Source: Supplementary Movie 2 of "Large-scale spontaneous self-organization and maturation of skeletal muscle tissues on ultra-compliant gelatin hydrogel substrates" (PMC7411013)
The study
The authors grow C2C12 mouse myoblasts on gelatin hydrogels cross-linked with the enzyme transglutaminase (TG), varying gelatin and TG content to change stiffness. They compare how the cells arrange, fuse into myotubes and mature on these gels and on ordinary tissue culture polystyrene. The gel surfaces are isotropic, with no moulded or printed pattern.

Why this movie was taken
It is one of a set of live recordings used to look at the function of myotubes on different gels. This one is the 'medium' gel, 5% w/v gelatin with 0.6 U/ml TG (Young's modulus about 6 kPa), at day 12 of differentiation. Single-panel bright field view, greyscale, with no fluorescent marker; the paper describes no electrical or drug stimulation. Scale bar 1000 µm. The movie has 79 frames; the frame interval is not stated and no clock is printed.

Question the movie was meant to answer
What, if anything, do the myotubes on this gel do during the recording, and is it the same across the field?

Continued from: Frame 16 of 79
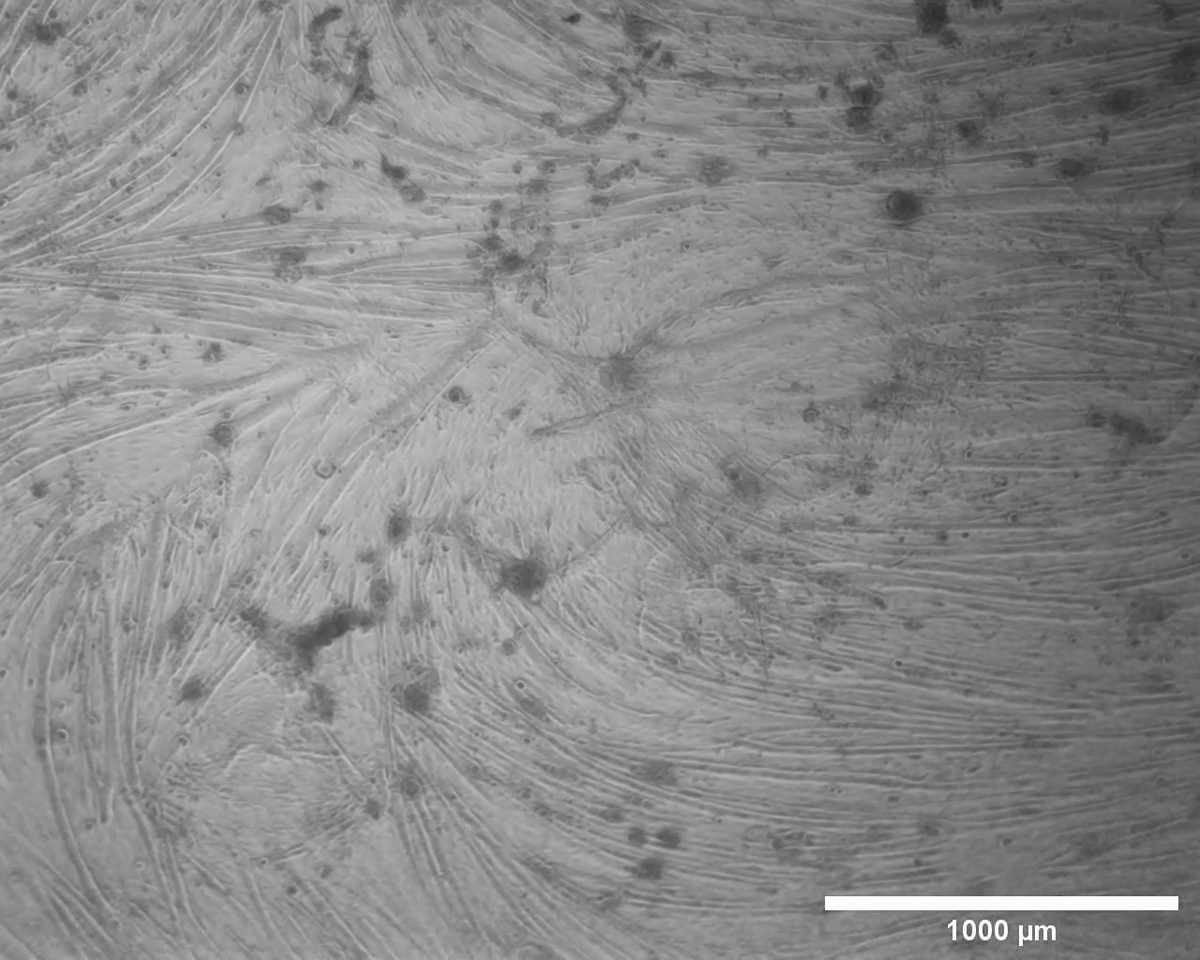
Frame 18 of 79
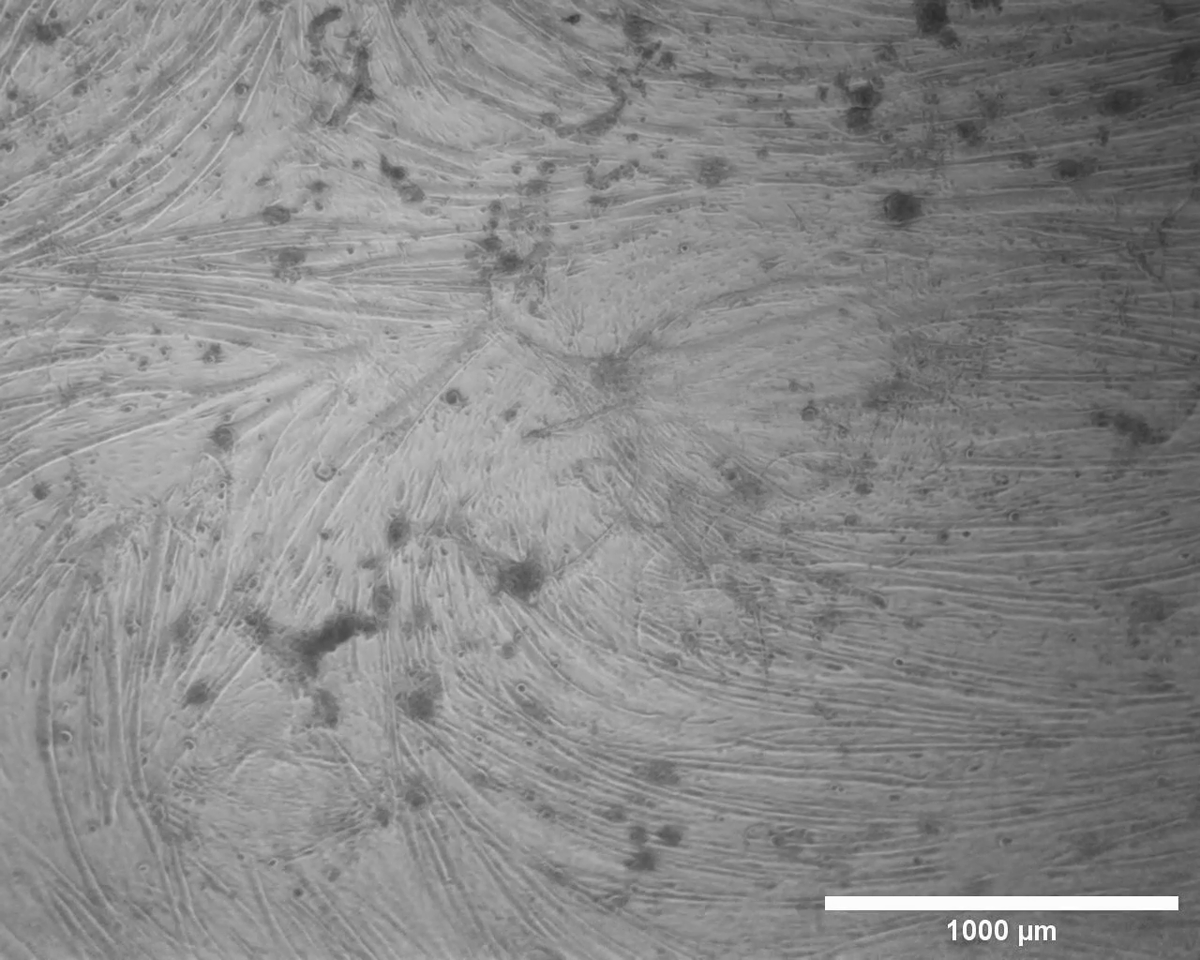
The central myotubes finish relaxing, and then a separate group in the lower curved bundles appears to contract. First the knot returns another 15–20 µm toward its starting place and then barely moves, so the central twitch is essentially over and most of its calcium has probably been pumped back into the sarcoplasmic reticulum.

In the last step, a cell clump on the lower bundle, which had been still, shifts about 30 µm down its length, while another further along the curve moves roughly 25 µm the opposite way. The 800 µm gap between them narrows by about 6%. Tissue above follows by about 15–25 µm, probably dragged along, while the fan hardly changes.

Ends converging without a matching pull at the knot favour local shortening over passive recoil. The bundles dragged passively earlier therefore seem able to contract on their own, suggesting separate pacing, though delayed spread of excitation from the centre or a mechanical trigger remains possible. One step cannot yet establish a full twitch.

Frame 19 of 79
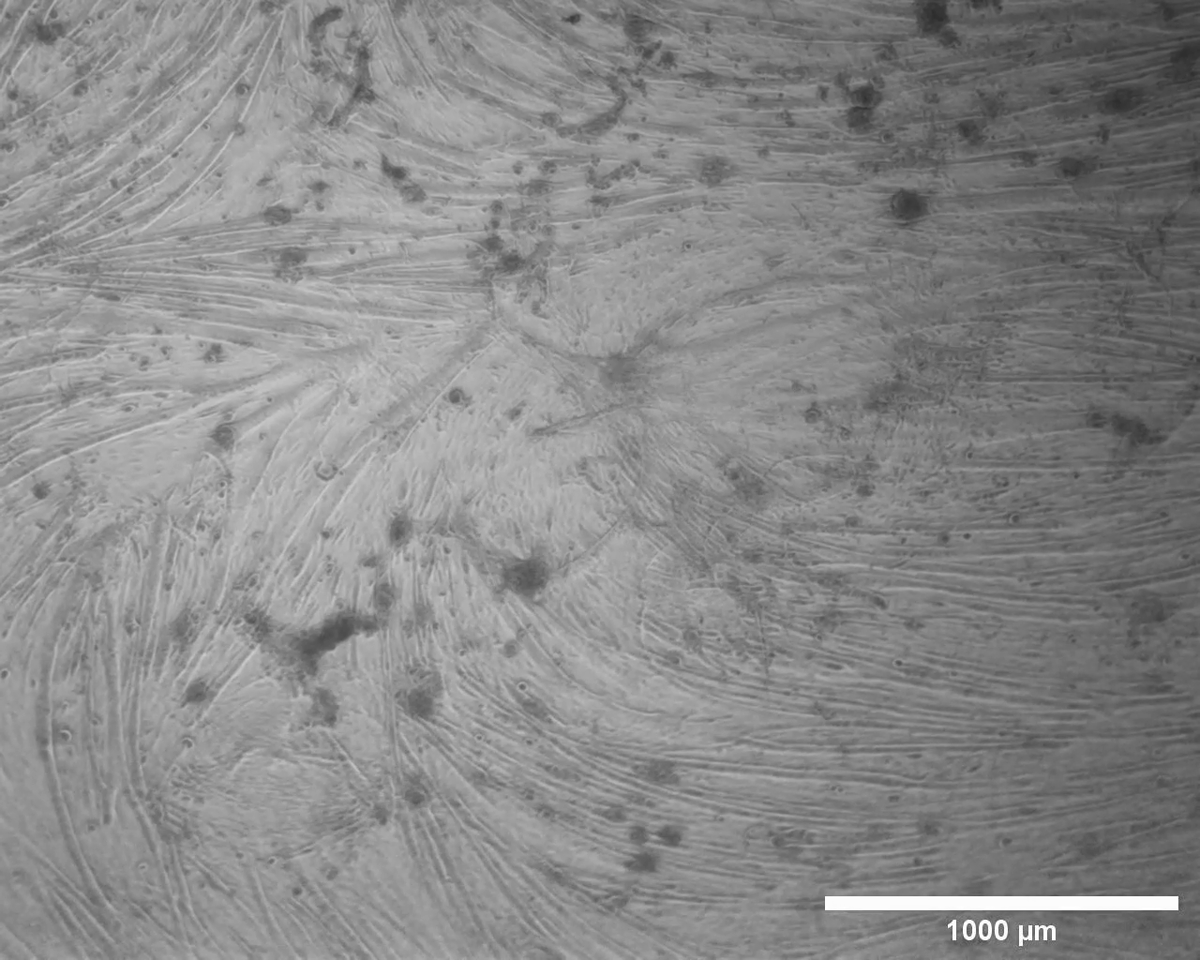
The central myotubes start to shift again, weakly, while the lower bundles begin to ease from the shortened position they reached in the last step. The knot moves about 25 µm toward the straight-bundle side, a quarter of its opening jump in the first twitch, and the tip of its free strand and the large clump below it move about 15 µm. A clump above the straight bundles moves nearly 20 µm, clumps deeper in that domain less than 10 µm, and one at its far end perhaps 6 µm inward.

This inward pattern from both ends suggests the start of a second contraction, probably with renewed calcium release in only some cells or begun late in the interval. Elastic return of tissue dragged by the lower bundles is an alternative, but weaker. The two lower-bundle clumps that had approached each other ease back by about 5–8 µm each, roughly a fifth of their shift, so relaxation has probably begun there too while most of the shortening remains. The fan follows by only about 5 µm, so activity remains patchy and the two groups are out of step.

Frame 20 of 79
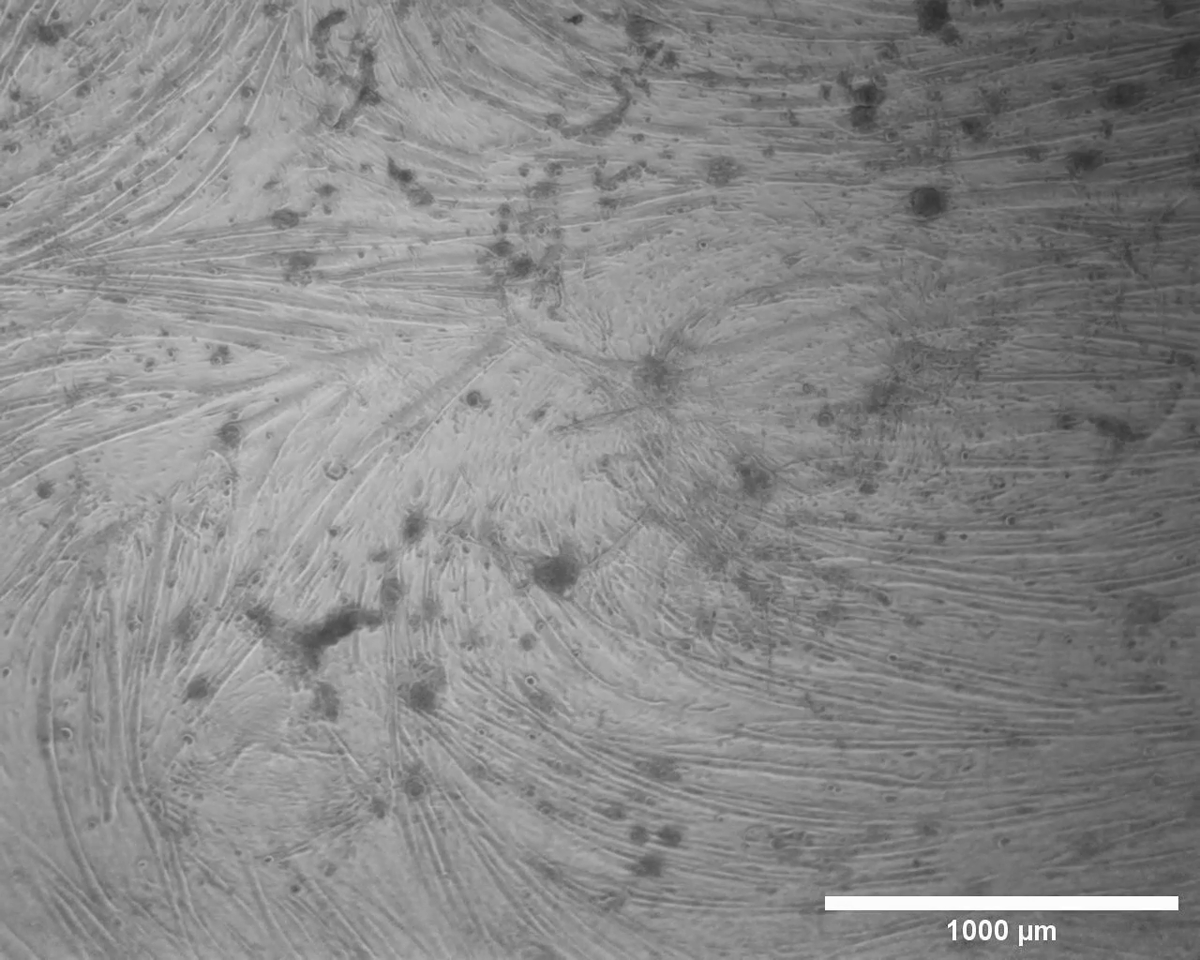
The central myotubes contract again, confirming that the weak shift in the last step was the start of a second contraction, while the lower bundles largely relax. The knot is pulled about 95 µm further toward the straight-bundle side and the large clump below it about 85 µm, close to the first twitch's opening jumps. Clumps at the far end of the straight domain move inward by about 45 µm while those midway hardly shift, so the stretch between shortens by roughly a tenth.

The similar site, direction and size suggest that much the same group of cells has fired again, after enough calcium was restored to the sarcoplasmic reticulum. Whether pacemaker-like myotubes or excitation spreading between cells coordinates them cannot be seen. The fan's tip-side clumps follow by 15–30 µm, fading with distance, as expected from dragging.

On the lower bundles the two approaching clumps have moved apart again, and about two thirds of their approach is now undone. That movement was therefore a brief twitch of its own, relaxing while the centre was pulling, so calcium is falling in one region as it rises in the other.

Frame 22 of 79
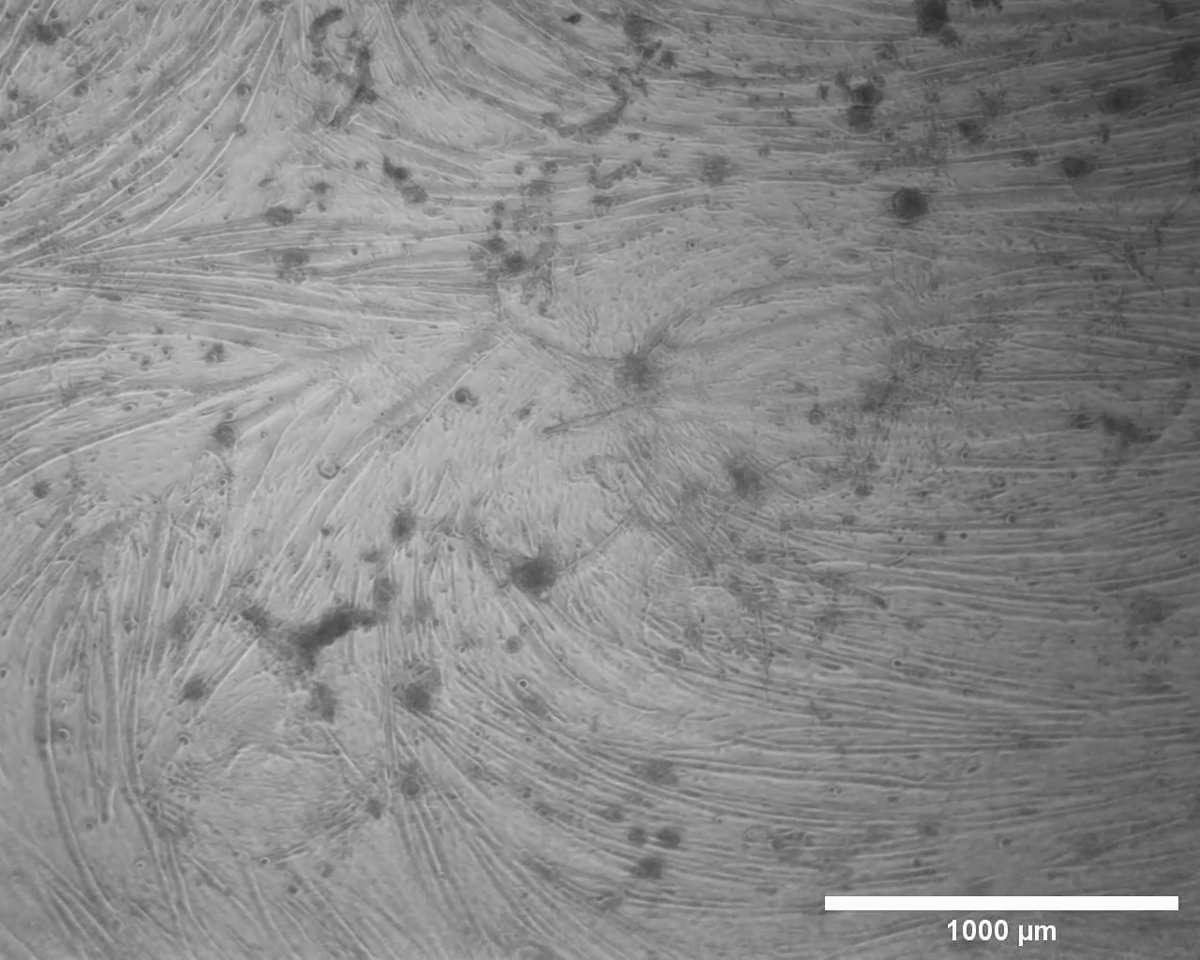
The central myotubes complete a second twitch: they shorten slightly more, then begin to relax. In the first step the knot creeps about 15 µm further toward the straight-bundle side, while the large clump below it moves perhaps 6 µm. In the next step both return by about 70 µm, and the clump above the straight bundles by about 50 µm. At the far end of that domain, clumps move outward by about 20–40 µm, so the shortened stretch again lengthens from both ends.

The knot's total excursion, very roughly 140 µm, matches the first twitch, as does the sequence of fast pull, slower finish and reversal. This suggests a similar group of cells is activated each time, with calcium now probably being taken back up and the stretched gel and tissue assisting the return. About half the knot's shift remains. The fan returns modestly, as expected from dragging. The lower-bundle clumps that approached at frame 18 are now back at their resting spacing to within a few micrometres, so the lower twitch is over and what little these bundles still move follows the centre.

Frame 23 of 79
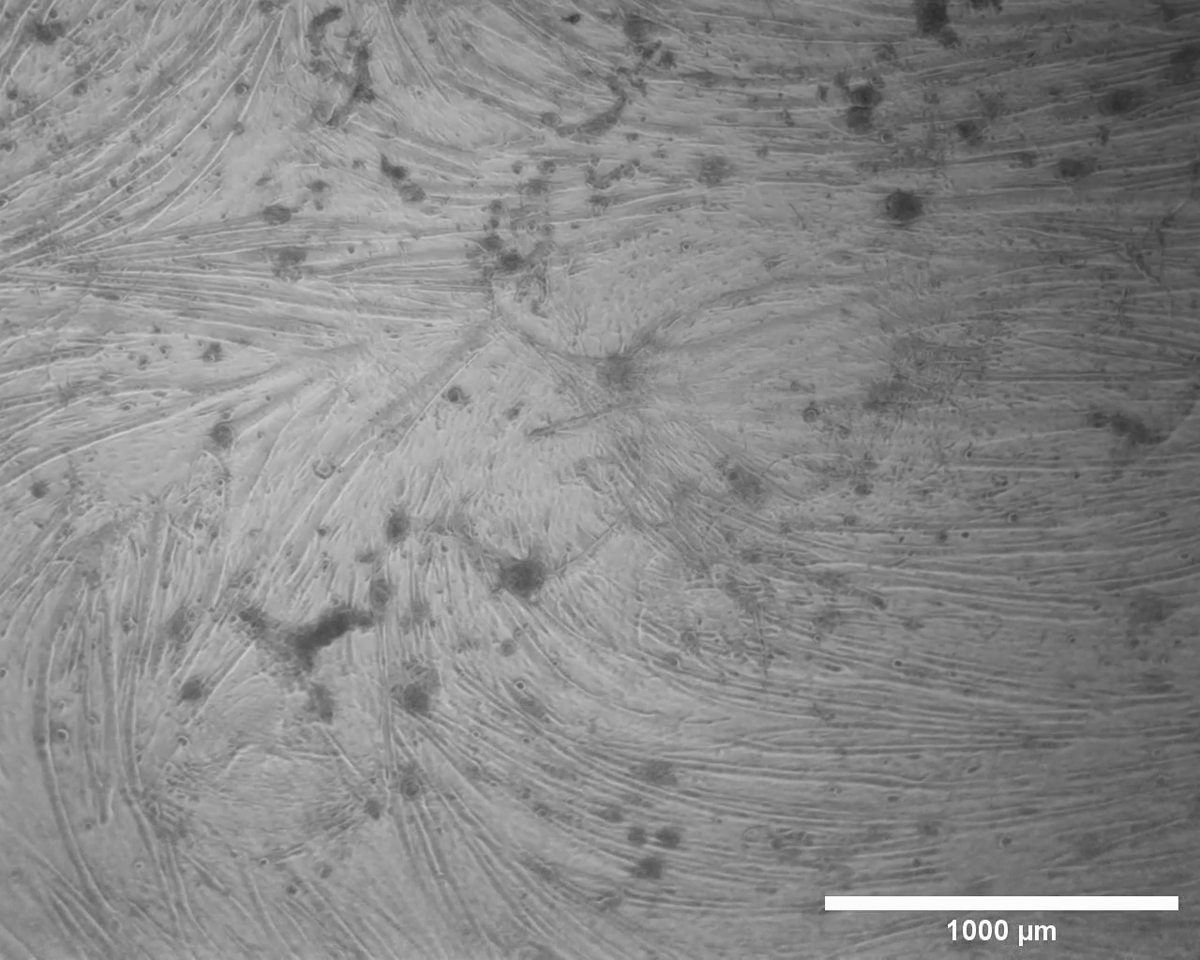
The central myotubes keep relaxing, and most of the second twitch's shortening is now undone. The knot returns about another 50 µm, leaving very roughly 20 µm of its 140 µm excursion, and the large clump below it returns about 30 µm, half its previous step or less. At the far end of the straight domain a clump moves about 25 µm outward, while markers midway hardly shift, so the stretch still lengthens from both ends.

The two relaxation steps together recover about as much as in the first twitch, so calcium reuptake and elastic return probably take a similar time in each. The slowing return is expected as few cross-bridges remain attached and the stored elastic strain runs down. Fan markers near the centre ease back about 10–15 µm, as expected from dragging. Lower-bundle clumps move only a few micrometres and lie at their resting places, so that group is at rest after its own twitch.

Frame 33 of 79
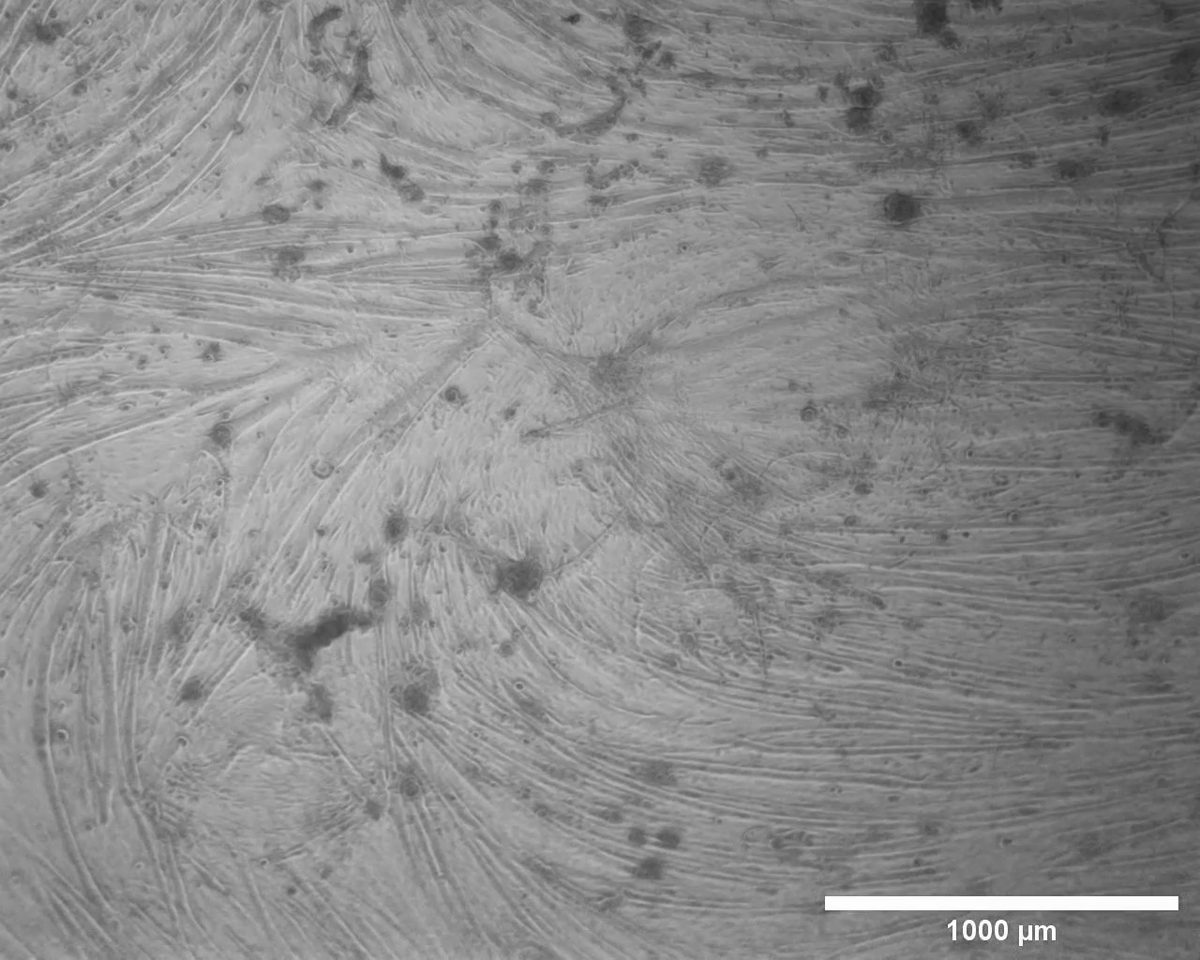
The central myotubes finish relaxing from the second twitch, and the far lower myotubes then repeat the small pull they gave at frame 3. By about frame 26 the knot has returned another 15 µm or so and is close to its starting place, so calcium there is probably back in the sarcoplasmic reticulum and few cross-bridges remain attached. At frame 25 a clump at the far lower side of the straight domain is drawn about 17 µm toward the edge of the view, with the lower bundles following by about 5–10 µm and the knot held in place; by frame 27 it has returned.

This pull has the same place, direction and size as the one at frame 3, twenty-two frames earlier. If the weak movement overlapping the first central twitch at frame 14 was another, the group fires about every eleven frames, as a pacemaker-like group of myotubes would. Its source still lies at or beyond the edge of the view.

No third central twitch follows. About seven frames of rest is clearly longer than the one- or two-frame pause between the first two, so the central group keeps no steady beat and probably fires in short bursts or at irregular intervals. The lower curved bundles stay at rest after their twitch, moving only when dragged.

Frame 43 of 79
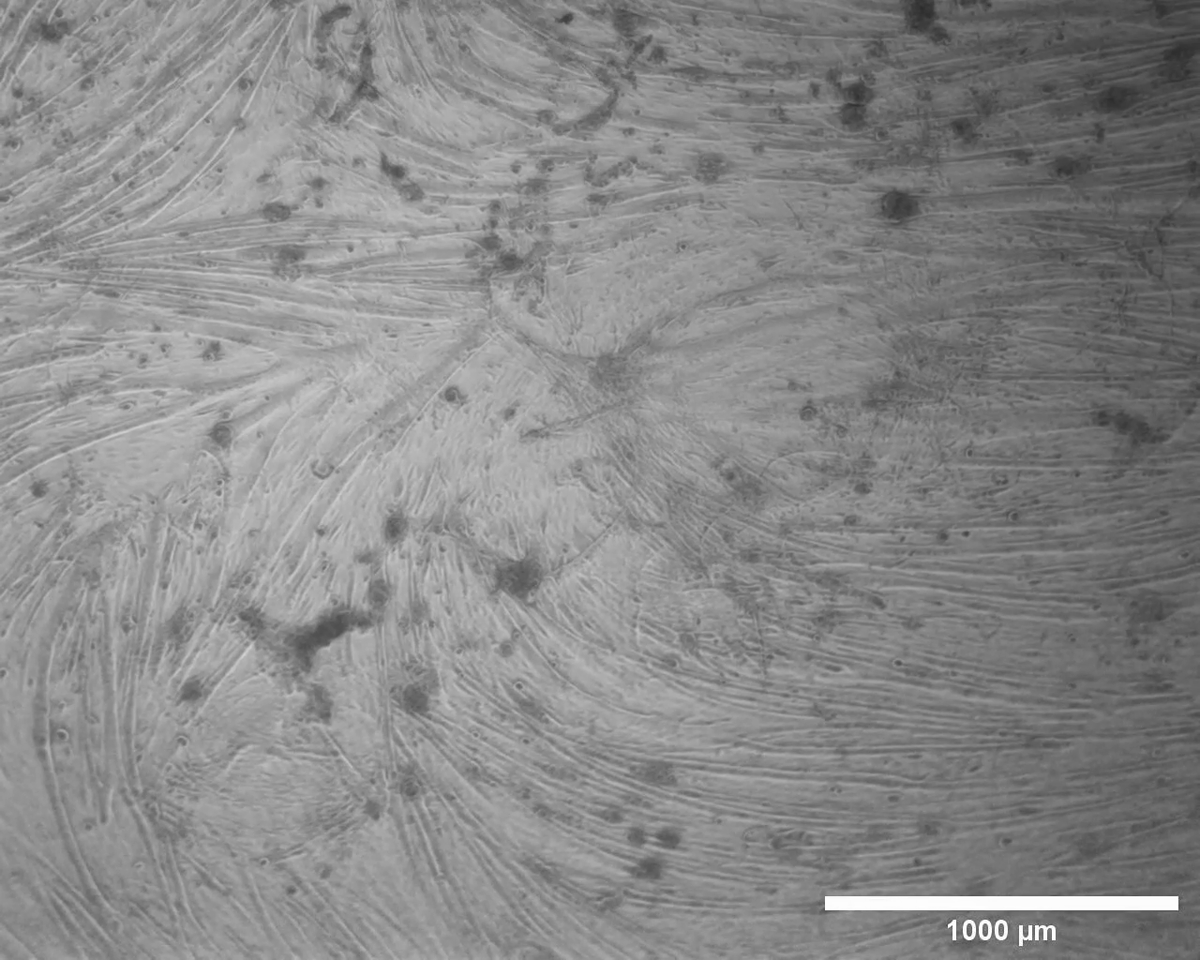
Three groups of myotubes contract in turn during this interval, while the centre stays at rest. First the far lower myotubes pull again at frame 36, drawing a clump about 17 µm toward the edge of the view, eleven frames after their last pull, and let go by about frame 38. Before they have finished, the lower curved bundles twitch: at frames 37–38 a clump moves about 30 µm down the bundle and one further along the curve about 30 µm the opposite way, closing their gap by about 6%, and by frame 40 both are nearly back. This repeats the frame 18 twitch in place, direction and size. The short delay might mean that the far pull triggered it, though one such sequence could be chance.

The upper curved bundles at the edge of the view then start to shorten at frame 42. By frame 43, clumps on their straight-bundle side have moved up to about 35–40 µm and those on the fan side the opposite way by about 15–40 µm, both also toward the edge, so the pull probably centres there and cells beyond the view may share in it. The shift fades toward the knot, which stays put, so dragging by the centre is unlikely. With no relaxation yet, an upper twitch is not established.

The central group has now rested for about 17 frames. The regions therefore fire separately, the far lower one with a regular beat so far.

